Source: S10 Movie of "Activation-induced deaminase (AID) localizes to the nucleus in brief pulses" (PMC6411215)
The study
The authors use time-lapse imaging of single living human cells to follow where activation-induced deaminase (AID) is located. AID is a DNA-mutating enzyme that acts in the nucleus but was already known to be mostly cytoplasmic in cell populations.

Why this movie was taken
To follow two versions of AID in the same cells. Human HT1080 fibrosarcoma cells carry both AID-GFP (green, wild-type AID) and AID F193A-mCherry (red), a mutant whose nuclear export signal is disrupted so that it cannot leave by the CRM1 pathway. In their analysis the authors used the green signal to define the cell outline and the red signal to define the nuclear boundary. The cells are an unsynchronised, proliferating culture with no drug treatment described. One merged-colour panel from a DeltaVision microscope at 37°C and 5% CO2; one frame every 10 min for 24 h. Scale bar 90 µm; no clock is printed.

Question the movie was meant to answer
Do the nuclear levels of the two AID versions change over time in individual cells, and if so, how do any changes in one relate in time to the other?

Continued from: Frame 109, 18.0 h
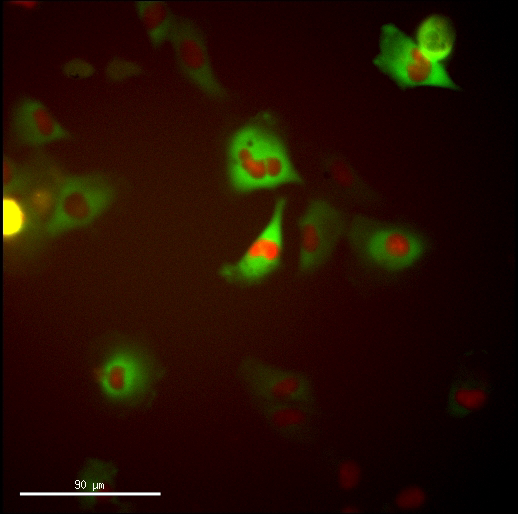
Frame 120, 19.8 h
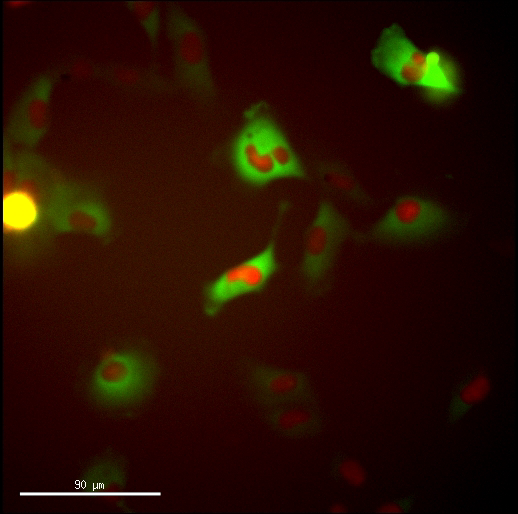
The new upper-left daughters rebuild their nuclear barriers: both versions are mixed at 18.0 h, but mutant-containing nuclei are present by 18.2 h, and both persist as the cells flatten and dim through 19.8 h. This repeats the earlier post-mitotic re-import, within about 20 minutes of the daughters first being seen. One daughter keeps its opaque inclusion.

The lobed-nucleus cell again loses AID exclusion in interphase. AID-GFP enters the round lobe first at 18.3 h, fills all lobes at 18.5 h and is largely gone by 18.8 h, with little change in outline. Its small AID-poor vacuole stays distinct, so focus or overlying cytoplasm cannot easily explain the filling. Lobe-by-lobe entry suggests local barriers failing separately, though brief import followed by export could also fit; the mutant hardly changes. The outer cell beside the saturated mass shows a similar rise at 19.5-19.7 h, clearing by 19.8 h.

The probably dying ball covers part of its neighbour's nucleus at 19.0 h, shows several vacuoles at 19.5 h, then lies over the neighbour's tail, again mimicking import. The mutant-rich cell migrates away, stretching a thin tail, and keeps its AID sorting.

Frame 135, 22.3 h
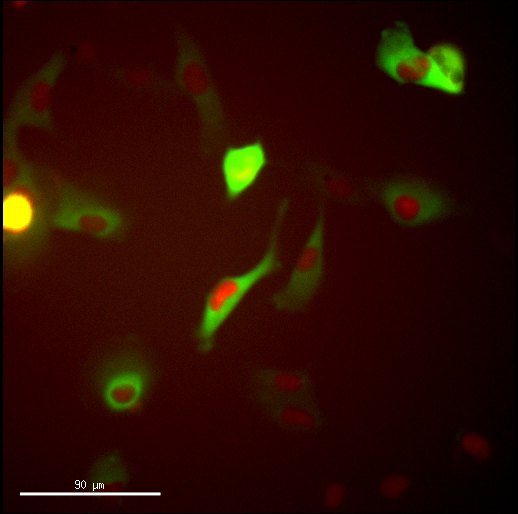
The lobed-nucleus cell again lets AID-GFP into its nucleus briefly: all lobes by 20.3 h, cleared by 20.7 h, then mainly the large lobe at 21.5 h, cleared by 22.0 h. With the 18.5 h episode, this makes three entries in about three hours, each lasting less than half an hour. The mutant dips slightly at 20.2 h and then brightens as the nucleus compacts, so it does not track AID-GFP closely. Repeated rupture of a deformed envelope is a strong candidate, with import outpacing export as the alternative.

By 22.3 h this cell has contracted into a bright, angular body with AID-GFP throughout, mutant spreading into the cytoplasm and only part of it still in the large lobe. Mitotic envelope breakdown is plausible, given the similar 8.7 h cell, but a larger rupture cannot be excluded.

The left-hand cell, rounding inside a bright AID-GFP rim, fills its nucleus with AID-GFP at 21.7-22.0 h and clears it by 22.2 h without losing mutant.

The mutant-rich cell lengthens along its tail, and its bent nucleus straightens, probably under traction. The vacuolated ball swings away on a narrow attachment at 20.3 h, then returns over its neighbour.

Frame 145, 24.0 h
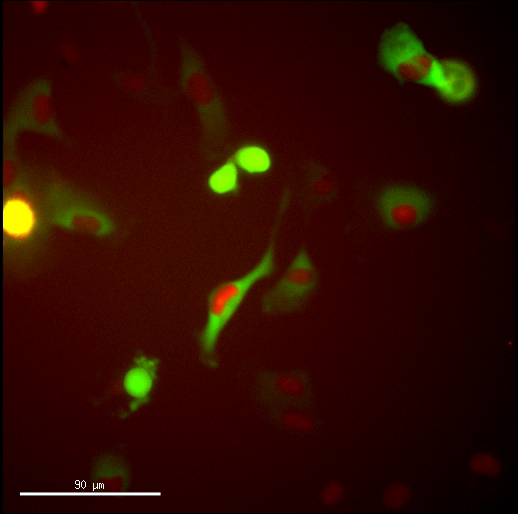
The cell with the lobed nucleus completes the fifth clear mitosis, which settles the 22.3 h ambiguity: that mixing was probably the onset of mitotic envelope breakdown. Both versions are evenly mixed at 22.5 h, and the cell is nearly round at 22.7 h and stays spherical to 23.7 h. By 24.0 h it is two daughters, neither with a distinct nucleus yet. From mixing to division takes about 1.5 h, against roughly 20-40 minutes in the four earlier divisions, perhaps because deformed or abnormal chromosomes slow spindle attachment.

The left-hand cell collapses. Its nucleus gains AID-GFP overlap again at 22.7 h, and by 22.8 h the cell is an AID-GFP-filled ball with the mutant spread through it and no recognisable nucleus. Its engulfed mCherry body stays separate beside the ball. Beaded fragments gather around the cell from 23.0 h. Apoptosis is likely, though mitotic rounding with retracting processes remains possible; the loss of compartments is not evidence of regulated import.

The isolated cell survives with its AID sorted, as does the mutant-rich cell with its long tail. The lower-edge cell now has a clear mutant-containing nucleus, consistent with re-sorting after division.

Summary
Wild-type AID-GFP and export-blocked AID F193A-mCherry enter the same nuclei, but the wild type can also leave through CRM1. In interphase AID-GFP was mostly cytoplasmic and the mutant mostly nuclear, through migration, contraction and tail release. This steady split probably reflects a balance of import, cytoplasmic retention, export and nuclear degradation.

Mitosis erased the split. Both versions mixed as cells rounded, and pairs were seen near 5.0, 6.0, 9.3, 17.8 and 24.0 h. In the first four, mutant-containing nuclei reappeared within about 10-20 minutes of the separated pair, as expected from re-import through new envelopes. A lower-edge cell also mixed at 13.7 h and later re-sorted.

One of the blebbed pair became a rounded, vacuolated, probably dying cell, and its overlap with its neighbour mimicked import. The left-hand cell collapsed near 22.8 h.

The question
Yes, nuclear levels change in individual interphase cells. AID-GFP filled the nucleus within one or a few frames and cleared in about 10-60 minutes: twice in the upper-chain end cell (0.5, 4.5 h), repeatedly in the lobed-nucleus cell (3.2, 5.0-6.0, 18.5, 20.3, 21.5 h), in two cells beside the saturated mass, and in the left-hand cell at 21.7-22.0 h. Flat outlines, sharp neighbours and vacuoles that stayed dark rule out thickness or focus for the best cases.

The mutant did not rise with these episodes in unsaturated nuclei. In the strongest (4.5, 5.5 h) it fell at the same time, by a quarter to a third, appeared in the cytoplasm, and returned before AID-GFP had fully left. At 0.5 and 18.5 h it hardly changed. So the relation is sometimes opposite, never clearly parallel, with no lead or lag at 10-min resolution. Falling mutant suggests a brief envelope leak rather than regulated import, at least then; episodes without a fall could be import bursts or export lapses. A companion movie of the same double line shows the same opposite change, and one of the mutant alone shows sudden nuclear dips with recovery. Saturation hides mutant rises in the two brightest nuclei early on.

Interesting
1. AID-GFP entry recurs in the lobed nucleus and can begin in one lobe. Repeated envelope rupture at weak, curved regions could give AID unscheduled access to DNA. Moderately confident of the pattern; the rupture is inferred. Test with an unrelated NLS reporter, a BAF or cGAS rupture marker and leptomycin B, and score DNA damage after each episode.

2. The lobed nucleus lost about half its total mutant between 7.5 and 12.2 h, against 20% or less in two ordinary neighbours, without AID-GFP entry. It might have entered a cell-cycle phase with faster nuclear AID degradation. Confident of the decline, not its cause. Test with a FUCCI reporter and a proteasome inhibitor.

3. The lobed-nucleus cell took about 1.5 h from mixing to division, longer than the other four. Abnormal chromosomes might prolong the spindle checkpoint. Low confidence, from one cell. Test by labelling chromosomes and kinetochores in cells with lobed and oval nuclei, with and without checkpoint inhibition.

